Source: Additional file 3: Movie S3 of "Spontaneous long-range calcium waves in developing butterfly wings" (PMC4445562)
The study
The authors displace the forewing of freshly pupated blue pansy butterflies (Junonia orithya), load the exposed hindwing with a calcium dye, and film the living wing tissue to ask whether calcium signals could be involved in wing scale and colour pattern development.

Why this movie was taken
It is one of the recordings of the basal region of the hindwing, around the prospective discal spot; no injury or drug is mentioned for it. The dye is Fluo-4 AM or Fluo-8 AM (which one is not stated), brighter when calcium rises. Single panel, confocal, pseudocolour: the bar runs from dark blue (low) to red (high). Dye loading can be uneven and the dye can bleach. Images were taken every 10 s; the file seems to show about one every 20 s, with some repeated frames. Printed clock (h:min:s) runs from 0:00:00 to 0:56:20. Scale bar 300 µm. No structures are labelled.

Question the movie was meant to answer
How does the calcium signal in this part of the wing behave over space and time?

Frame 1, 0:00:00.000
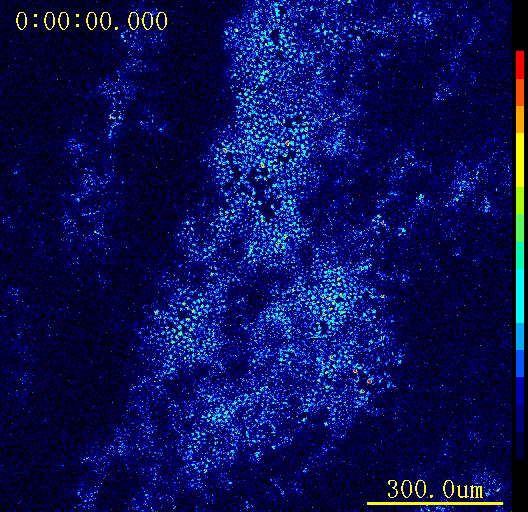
The pupal hindwing of Junonia orithya is a living sheet, with a dorsal epithelium facing the dye and a ventral one beneath it. Soon after pupation these cells have yet to build scales; in later development, some become scale and socket cells, and their positions help determine the colour pattern. The prospective discal spot lies in this basal region. Cells generally keep cytosolic calcium low by pumping it out or into the endoplasmic reticulum. In other epithelia, IP3-triggered store release can raise it briefly, and gap junctions can relay that rise between neighbours. With no injury or drug mentioned, the recording asks whether this tissue produces calcium signals of its own and whether they stay local or travel.

At the start, most of the visible epithelium reports low to moderate Fluo signal, as a fine mosaic of cell-scale points roughly 10 µm apart. The signal is strongest along one broad band and in several patches 100 µm or more across, while a few isolated points, probably single cells, are near the top of the scale. Small gaps within the band may be unloaded or damaged cells. One frame cannot separate raised calcium from uneven loading or a curved wing leaving the focal plane; only change over time can.

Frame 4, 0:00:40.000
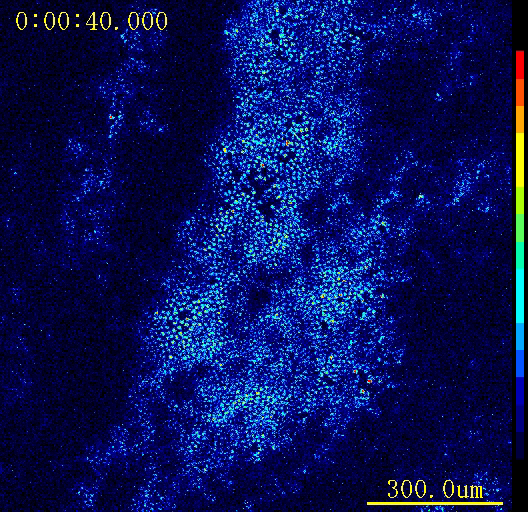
Groups of neighbouring cells are probably changing their cytosolic calcium together within tens of seconds. Along one flank of the broad band, a strip of previously weak cells, up to about 100 µm wide, reports more Fluo signal, rising in steps over the 40 s. Cells between the band and the large patch nearest its end also brighten, partly filling the dim zone there. The patch on the band's opposite side strengthens, while the lowest patch gains signal on its side nearer the band as its far side weakens.

The gaps in the band and the cluster of very bright single cells stay in place, so the sheet is not sliding sideways, and fixed differences in dye loading cannot explain the change. Calcium or IP3 passing through gap junctions could recruit neighbours, but three time points do not show a clear travelling front. A slight focus shift across the curved wing could still contribute. The persistently bright cells may be damaged or heavily loaded.

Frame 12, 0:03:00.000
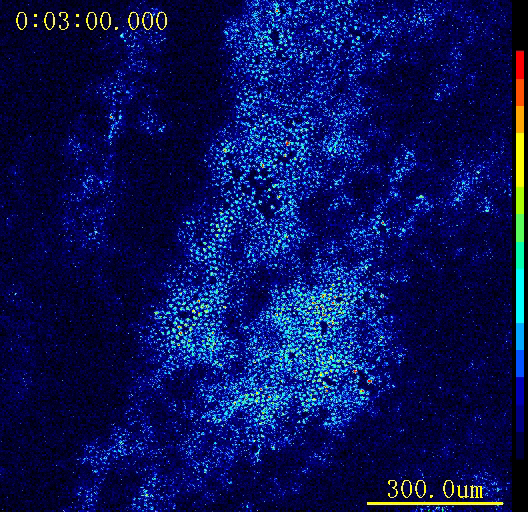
The epithelium now shows calcium activity spreading from one group of cells to the next. After the lowest patch strengthens, cells between it and the persistently very bright cells report more Fluo signal by about 1:40 to 2:00. Around the dim zone the weak signal roughly doubles by 1:20, and the rise then enters the large patch's near side, reaching its upper part by 2:40 to 3:00. That part had dimmed slightly before rising again, so its cells can probably be reactivated within a minute or two. The front advances at roughly 150-180 µm per minute, or 2.5-3 µm/s, consistent with cell-to-cell relay, perhaps by IP3 or calcium through gap junctions, with store release renewing it. Cells behind stay raised, so this is a broad expansion rather than a narrow pulse.

Small groups beyond the large patch also rise by 1:00 to 1:20, before its upper part, so they were probably activated by another route.

The band's lower end, below its gaps, meanwhile dims, and its flanking strip brightens and then partly fades, as expected if pumps are clearing calcium. The gaps stay put while neighbouring regions change in opposite directions and in sequence, which makes a simple focus shift or bleaching less likely.

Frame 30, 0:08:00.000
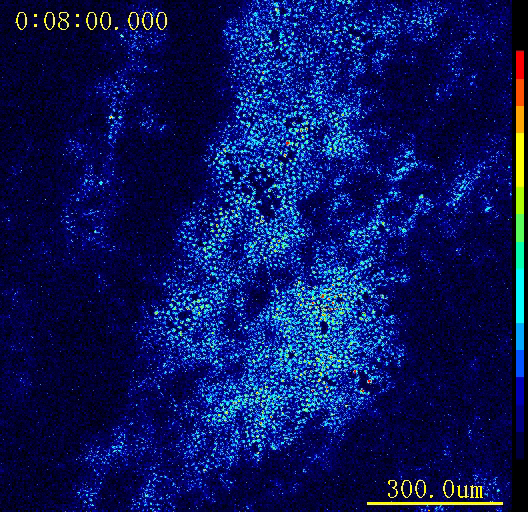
The epithelium switches calcium activity on again in groups of cells that had just quietened, so the signal recurs rather than settling. After 3:00, the large patch and most of the lowest patch lose Fluo signal until about 6:20, but the lowest patch's far end rises late, near 4:00, as if the first expansion reached it last. The patch at the band's lower flank then leads the new round: it weakens around 4:40, recovers by 5:20 to 6:00, and the weakly loaded tissue beside it rises by 6:20. The large patch's near side follows by about 6:40 and its upper part by 7:20; by 8:00 the upper band, the large patch and the lowest patch are all raised, and the flank patch is fading.

That recovery argues against bleaching, and the opposite changes against a focus shift alone. Pumps probably clear calcium and refill the stores before IP3 receptors release it again. The order from flank patch through the dim zone into the large patch, at about 3-4 µm/s, fits cell-to-cell relay; cells around the band's gaps also rise early, by 6:40, so a second local start is possible. One repeat, about five minutes apart in the large patch, does not establish a regular rhythm.

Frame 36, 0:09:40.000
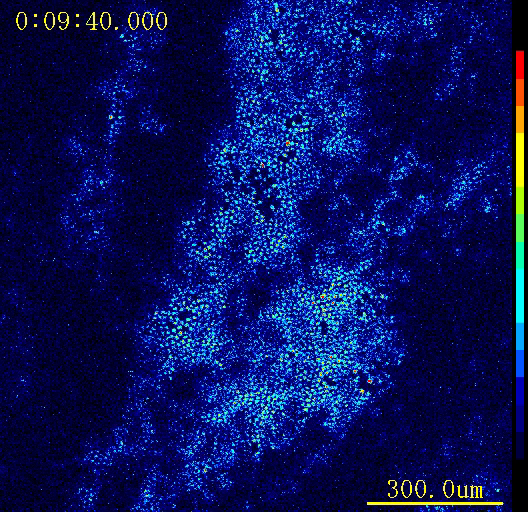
The epithelium is winding down its shared activity while one neighbouring group switches on again. Fluo signal in the large patch stays high until about 8:40, then declines gradually; most of the lowest patch and the upper band are also weaker by 9:40, and the dim zone between patches reopens. This decline lasts about a minute, much longer than a single brief calcium spike, so continuing release or staggered activity among cells probably offsets pumping into the endoplasmic reticulum and out of the cell. Scattered bright cells remain among faded neighbours; mostly these cells were already among the brightest at the start, so uneven dye loading explains them better than slow clearance.

The patch at the band's lower flank does the reverse: weakest around 8:20 to 8:40, it recovers in its lower cells by 9:00 to 9:40 while its upper cells are still low. Its previous low was near 4:40, so its cells have repeated after roughly four minutes, out of step with the large patch. The rise had just reached the lowest patch's far end, at 8:00 to 9:00, so this round may be circling back into the flank patch from below, although separate local store release remains possible.

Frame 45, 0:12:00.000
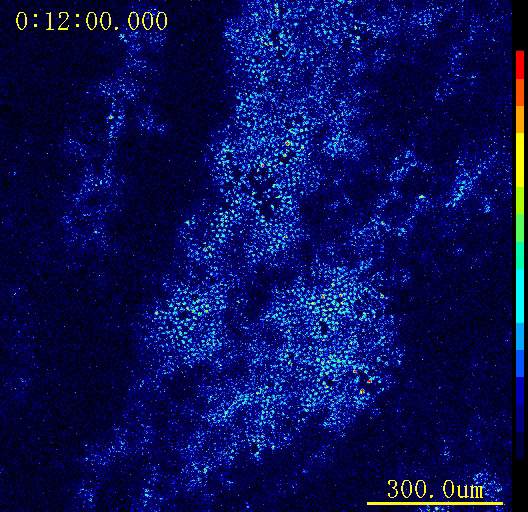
The epithelium passes into a quieter phase, in which calcium removal outpaces release and, apart from the flank patch finishing its recovery, no group clearly switches on. The lowest patch falls most, losing much of its Fluo signal by about 11:00 and staying low. The large patch declines more slowly and unevenly, with its usual brighter cells standing out among dimmer neighbours. The patch at the band's lower flank still carries its rise upward, its upper cells peaking near 10:20; it then weakens from about 11:00, so it is again later than the lowest patch.

Because neighbouring groups fade at different times, local differences in release and pumping are more likely than bleaching alone, although bleaching or a slow focus drift could add to the general dimming. Stores are probably refilling, which only a later rise could support. The few very bright cells beside the large patch's gaps barely change; they may be damaged or heavily loaded, but at least one already sits at the top of the scale, where a further rise would not show.

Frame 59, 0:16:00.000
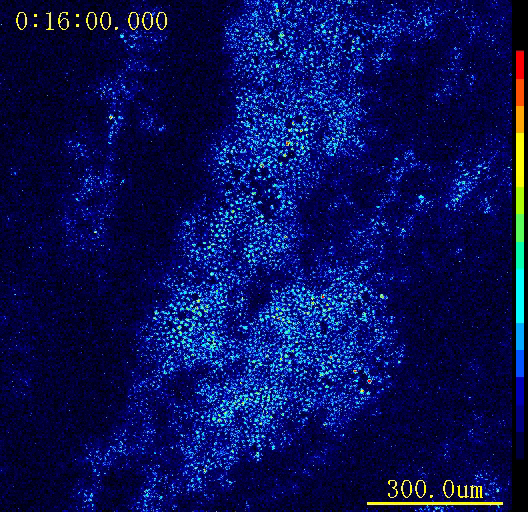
The epithelium ends its quiet phase with a new round of calcium release, showing that its cells were still able to respond. Fluo signal stays low or declines slightly until about 14:40, then the patch at the band's lower flank strengthens by 15:20. By 16:00 the lowest patch, the near side of the large patch, cells between them and the band around and below its gaps have risen too. This recovery makes bleaching a poor explanation for the earlier dimming and fits stores having refilled.

The flank patch again rises before the large patch, as it did at the start and at 6:00, so this part of the order repeats. The weakly loaded tissue between them rises in turn, which favours relay, but the upper band rises hundreds of micrometres away in the same 40 s, suggesting separate initiation there. Cells on the large patch's far side meanwhile stay weaker, arguing against a uniform focus or brightness shift. The lowest patch waited about eight minutes since its last high, and the flank patch about six, so recurrence looks irregular.

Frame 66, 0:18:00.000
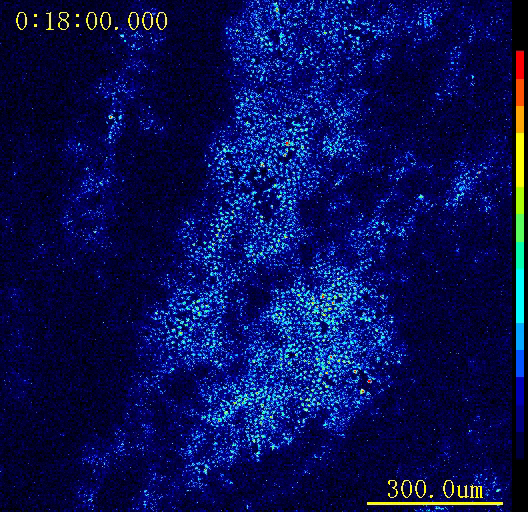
The epithelium now carries the new round of calcium activity across the large patch as a broad wave. The flank patch, which rose first, is already losing Fluo signal by about 17:00. Meanwhile the rise moves from the large patch's near side to its far side, reaching cells beside the persistently very bright ones by 17:00 to 17:20. That is roughly 150-200 µm in about a minute, close to the earlier 2-3 µm/s and consistent with gap-junction relay renewed by store release, though staggered local activation could look similar.

By 18:00 the large patch's near-side cells have dimmed, widening the quiet zone next to the flank patch, while its far-side cells are only starting to decline. Cells recruited first thus recover first, as expected if pumping and declining store release follow behind the advancing rise. This round has a clearer trailing edge than the early expansion. The upper band also weakens, despite its distance, so its activity probably ends independently.

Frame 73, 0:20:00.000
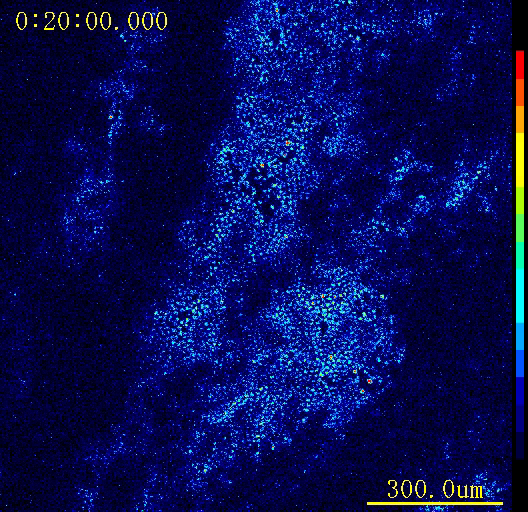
The epithelium is recovering from this third round: calcium removal outpaces release across the large and lowest patches, with no new wave entering them. Their Fluo signal falls gradually over the two minutes. The lowest patch has visibly faded by 18:40 to 19:20, and the large patch's far side, which was recruited last, follows by 20:00. Scattered cells there stay brighter than their neighbours, as in the earlier decline, and are mostly the same persistently bright cells, so dye loading probably explains them. The flank patch goes on weakening.

Small groups beyond the dim tissue beside the upper band do the opposite. The rise left the large patch's upper edge, where it peaked at 17:20, reaches the closest of these cells near 18:20 and strengthens the next ones by 19:40 to 20:00, roughly 300 µm in two and a half minutes. That order suggests the same round continuing outward as a slow, weakening relay, although separate local release cannot be excluded in such faint tissue. Opposite changes in the main patches and these groups make bleaching or a uniform loss of focus a poor sole explanation for the dimming.

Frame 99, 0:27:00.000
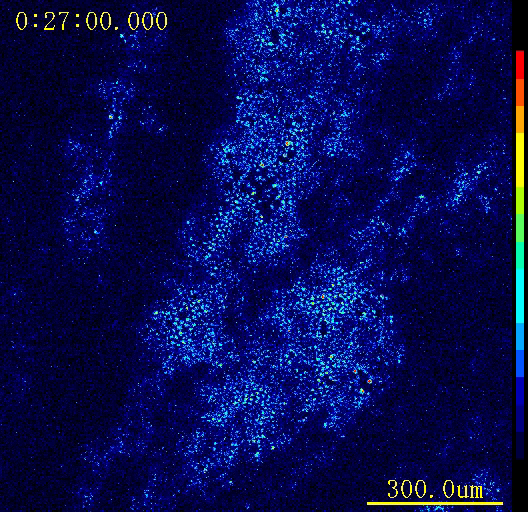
The epithelium goes through a fourth round of calcium release, again with neighbouring groups out of step. Fluo signal sinks further until about 21:00 to 22:20, except that faint tissue beyond the flank and lowest patches rises near 21:00 and the lowest patch's far end near 22:00. By 23:20 the flank and lowest patches are raised while the large patch is still weak; by 24:40 the large patch and the band below its gaps have risen and the lowest patch has faded. The large patch then declines through 27:00. The upper band also rises by 23:20 to 23:40, in its own wave from its outer side.

The front crosses the lower patches in one continuous direction at about 2-2.5 µm/s, favouring relay. The tissue around the dim zone between the flank and large patches shows a weak signal that nearly doubles by 24:00, between its neighbours in time, so it probably carries the wave despite poor loading or focus. The flank patch also led in the previous round, about seven minutes earlier. By 27:00 the flank and lowest patches are modestly stronger again, perhaps starting another round. Peaks now reach about three quarters of their early height, so bleaching or dye loss probably contributes, but stores still refill.

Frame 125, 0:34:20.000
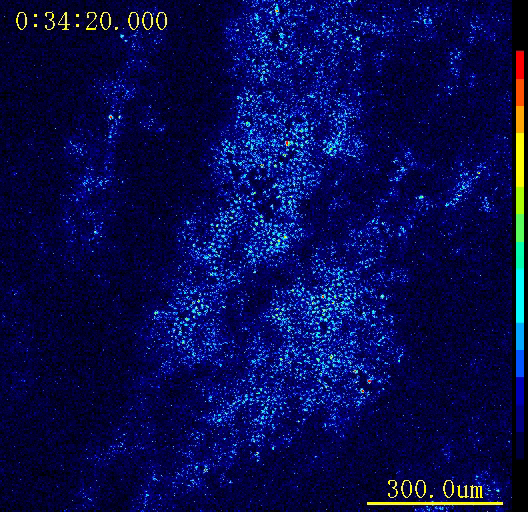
The epithelium completes two more rounds of calcium release in a similar order, suggesting a loose local rhythm. The flank and lowest patches, raised at 27:00, lose Fluo signal as activity enters the large patch's near side by 28:20 and concentrates in its upper part by 29:40. Both lead patches rise again by 31:40, and the large patch follows by 33:20 before declining. Cells below the band's gaps strengthen later still, around 29:40 to 30:40 and again at 34:20.

With the round at 23:20, the lead patches have now repeated at roughly four- to five-minute intervals, so my description of irregular recurrence at 16:00 no longer fits this later period. In both rounds one front sweeps from the lead patches into the large patch at about 2-2.5 µm/s, through the tissue adjoining the lowest patch and also across the margin of the dim zone, which rises near 28:20 and 32:40. Relay therefore fits better than separately paced groups here. The upper band has its own waves, passing down toward the gaps at 28:00 to 29:00 and 32:00 to 33:20. Repeated recovery suggests that store release and refilling still cycle, probably with a refractory period setting the interval.

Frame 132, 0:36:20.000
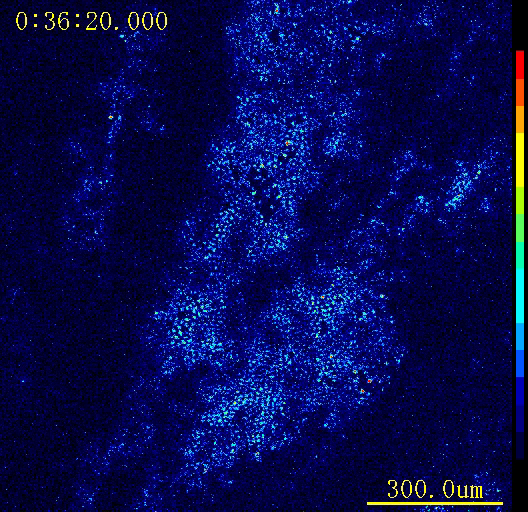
The epithelium starts another round of calcium release on schedule, about four minutes after the lead patches last rose, which supports a local rhythm. Fluo signal rises first in faint tissue beyond both lead patches and in the lowest patch's far end, by 35:00. It then enters the flank patch from its lower edge by 35:20 and moves weakly upward, reaching its upper cells near 36:20. In the lowest patch the activity moves inward, recruiting most of it by 36:20. It advances about 150 µm in a minute, again near 2-3 µm/s, and the cells behind stay raised.

The faint tissue between the two lead patches rises with them, so one front probably sweeps both rather than each being paced separately. The large patch and the band below the gaps fade meanwhile, so their cells are probably still clearing calcium and refilling stores. The wave is heading toward the large patch, which favours the suggested relay route through the lowest patch, although the large patch has not yet responded. A small group far beyond the upper band also strengthens by 36:00, probably through local release.

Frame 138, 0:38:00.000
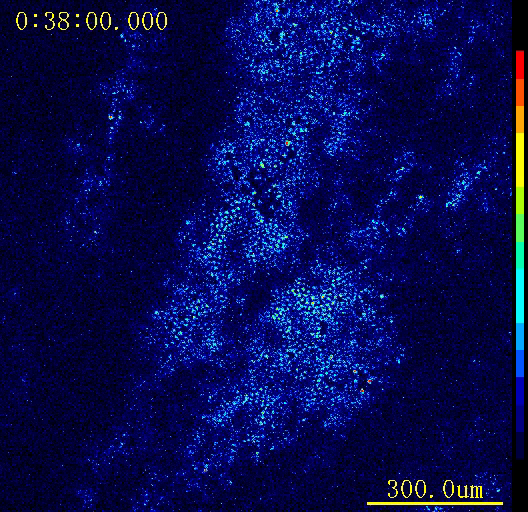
The epithelium now carries this round of calcium activity from the lowest patch into the large patch, the response that the relay route predicted. Cells at the junction and the large patch's near side report more Fluo signal by 36:40 to 37:00, its centre by 37:20, and its upper part peaks by 37:40 to 38:00. The lowest patch fades behind them, giving the wave a trailing edge. It travels at about 2.5 µm/s, so gap-junction relay renewed by store release now looks more likely than independent pacing of these two patches.

The weak tissue at the edge of the dim zone rises by about 40% at 37:00 to 37:20, in step with the advancing front, so it takes part too. As the flank patch weakens, the strip leading from it toward the gaps strengthens, perhaps a second relay running alongside, and cells below the gaps follow by 38:00. The upper band rises from about 37:20, before those cells peak, so it probably starts separately. The far small group fades as the nearer ones strengthen by 37:00 to 37:20 and the group beside the band begins to rise at 38:00, so another slow wave probably runs inward from that side.

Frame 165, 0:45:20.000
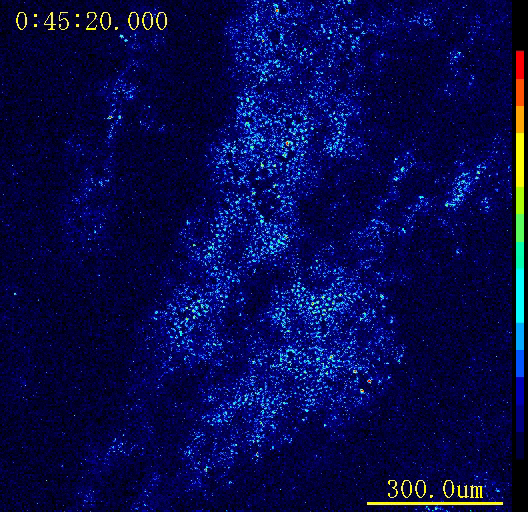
The epithelium completes two more rounds of calcium release in the familiar order. The flank patch recovers by 39:20 to 40:20 while the large patch fades; by 41:40 the large patch's upper part and the lowest patch are raised. The flank patch leads again at 43:00, and both others follow by 44:20. The large patch thus peaks about every three to four minutes, slightly faster than the four to five I gave earlier, perhaps because stores refill sooner. In both rounds the rise spreads outward from the flank patch, across the weak tissue beside it and into the large patch at about 2 µm/s; in the rounds since 23:20 it had entered from beyond the lowest patch instead, so the starting place can move.

The band around and above the gaps keeps a slower schedule, with the group beside it, peaking near 39:20 and 44:20. Small groups beyond the large patch also return by 44:20, and the farthest stays strong at 45:20 as nearer ones fade. Cells below the gaps are strong at 43:00 and 45:20 but weaker at 44:20, which argues against a focus shift. Neighbouring regions probably have their own pacing, only partly coupled through gap junctions.

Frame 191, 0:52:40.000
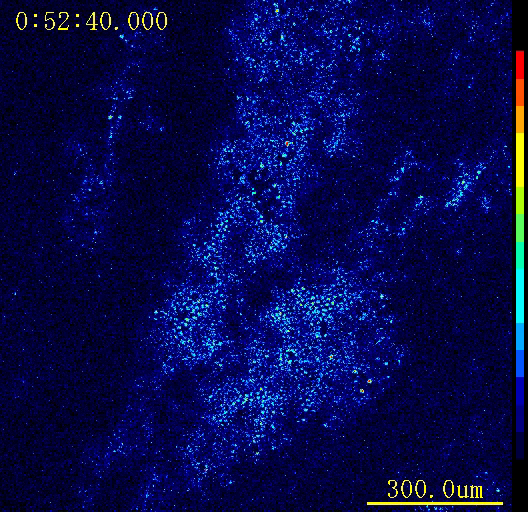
The epithelium keeps its local rhythm with the lead order intact, but the pace loosens. Fluo signal peaks in the flank patch near 46:20 to 46:40, when the lowest and large patches are weak; both rise by 48:00 as the flank patch fades. All three then decline, the flank patch drifting down until about 51:20. It recovers by 51:40 to 52:20 and spreads into its lower edge by 52:40, when the lowest patch and the near and upper parts of the large patch are raised again.

The lead patch thus repeated after three to four minutes, then after about six, so the faster pace I suggested at 45:20 did not last. The rise after the longer wait is also the larger, as expected if stores had more time to refill, although varying IP3 production could do the same. Peaks are by now only about 55-70% of their early height, so bleaching or dye loss is substantial, but the cells are not exhausted.

The band above the gaps peaks near 48:00 to 48:40, before the band farther up at 49:20, so this time activity moves away from the gaps; it is weak at 52:40 as the lead patches rise. Small groups rise in order from nearest, near 50:20, to farthest by 51:40 to 52:20. These regions still appear only loosely coupled to the lead patches.

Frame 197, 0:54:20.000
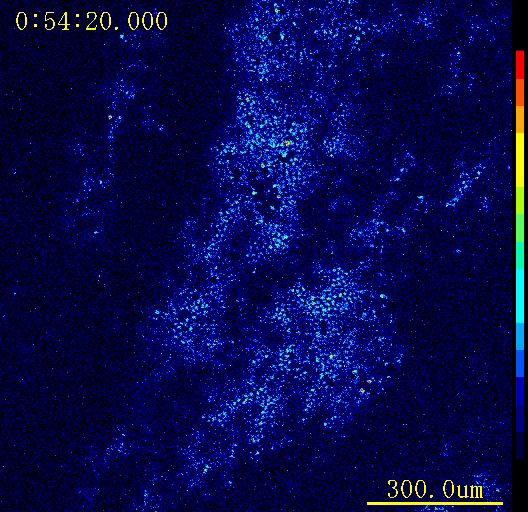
The epithelium passes calcium activity on from the lead patches, while the band is active along much of its length. As the flank patch loses Fluo signal from about 53:00, the large patch peaks, with its upper edge recruited by 53:00 to 53:20. This front crosses the lower patches at about 4-5 µm/s, the fastest so far, perhaps because the longer wait left more cells ready to respond. The large patch then dims by 54:20, along with the lowest patch, as pumping overtakes release. Beyond its upper edge, the nearest small group strengthens slightly by 54:20 to 54:40, consistent with onward relay.

Along the band, cells below the gaps peak by 53:20, but the upper band peaks then too, and only afterwards do cells just above the gaps rise, by 54:00 to 54:20. Tissue around the gaps changes by only a few percent. The rise above the gaps could therefore have come down from the upper band, as in several earlier rounds, or up past the gaps; the movie does not show a single wave along the band. My description of the band at 52:40 as only loosely coupled still fits.

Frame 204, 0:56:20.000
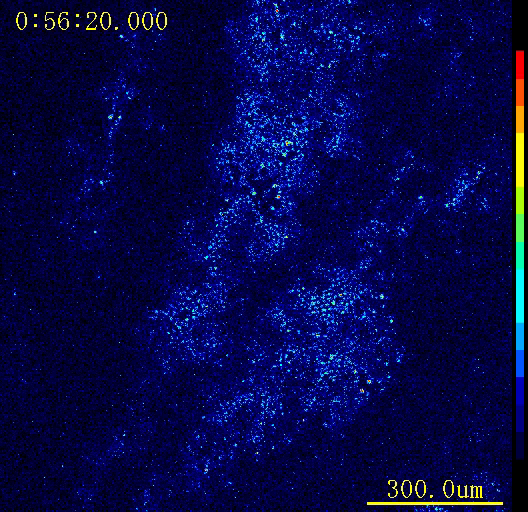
The epithelium ends the recording in the recovery phase of its latest round, with calcium removal overtaking release in most regions. Above the gaps, the band's Fluo signal fades gradually from about 54:40 and is clearly weaker by 56:20. The small group beside it stays raised until about 55:20, with a slight rise reaching its upper cells around 55:00 to 55:20, and then fades; the two probably share timing through coupling. Cells below the gaps and the lowest patch dim too, while the large patch shows mainly the cells that have been brightest all along.

Beyond the large patch, the farthest group is very slightly stronger by 56:20, too small a change to read as relay. The flank patch shows no new rise, only about four minutes after its last peak, so the next would be only just due.

Over 56 minutes, this tissue thus produced recurring calcium activity without any stated stimulus, mostly as slow waves and partly as local rises. The movie does not show what this activity does for scale or colour-pattern development.

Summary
The pupal hindwing epithelium repeatedly raises and clears calcium without any stated stimulus, in about eleven rounds over 56 minutes. Probably, IP3-triggered store release raises it, gap junctions relay it between neighbours, and pumps then clear it; the movie tests none of these steps, but slow waves in fly wing discs need the IP3 receptor, the pump SERCA and a gap-junction protein (PMC4980486). Activity first expanded across the lowest and large patches by 3:00, returned by 8:00, then subsided until about 14:40. The next round crossed the large patch by 17:20 and left recovering cells behind. In every round the flank patch rose before the large patch's upper part. Intervals were about five to nine minutes at first and three to six later. From about 21:00 to 38:00 waves entered from beyond the lowest patch; later ones spread from the flank patch again. The upper band and distant groups mostly kept their own timing, with waves that ran down the band, along it the other way near 48:00, or inward from its far side near 36:00-38:00. Most regions were recovering by 56:20. Peaks had fallen to about 55-80% of their early height, so bleaching, dye loss or focus drift contributed, although recovery continued.

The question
The movie answers it well for timing and spread. Calcium activity in this basal region recurs as broad, slow waves over 150-300 µm or more, mostly at about 2-4 µm/s and up to about 5 µm/s at 52:00-53:20, while different domains rise and fall out of step. The frames at 35:00-38:00 show spread best, 16:00-18:00 show a trailing recovery, and 23:20-24:40 show neighbouring groups in sequence. The interval is loose rather than fixed. These waves are faster than those of PMC4980486 (about 0.4 µm/s) and slower than those in other fly-disc cultures (15-18 µm/s, PMC5317010). Uneven loading, gradual dimming and a pseudocolour display leave absolute calcium levels uncertain. Exposure of the wing could itself have encouraged the waves. Neither the discal spot's boundary nor any effect on scales or colour can be read from this movie.

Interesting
1. The flank patch or tissue beyond the lowest patch starts each round in the lower patches, so pacemaker cells with faster refilling or more IP3 may lie there. I am confident of the order, but not of the cause; the start also moves between rounds, which would fit whichever cells recover first. Local IP3 uncaging or ablation of the lead cells would test it.

2. The dim tissue between the flank and large patches is probably not a coupling boundary: its margins rise each round by as large a fraction as their neighbours, and mostly between them in time. Its core is too faint to judge. Poor loading or curvature would explain the dimness; z-stacks or a ratiometric or genetically encoded sensor would settle it. The tissue around the band's gaps, where change is small, is a better candidate boundary.

3. The upper band and the lower patches behave as separately timed domains, with waves in each that can change direction. Whether they correspond to future pattern regions is unknown. Scattered cells that look raised during declines (9:40, 20:00, 56:20) are mostly bright throughout, so loading explains them better than a special cell type. Following the tissue until scales form would test any link to pattern.

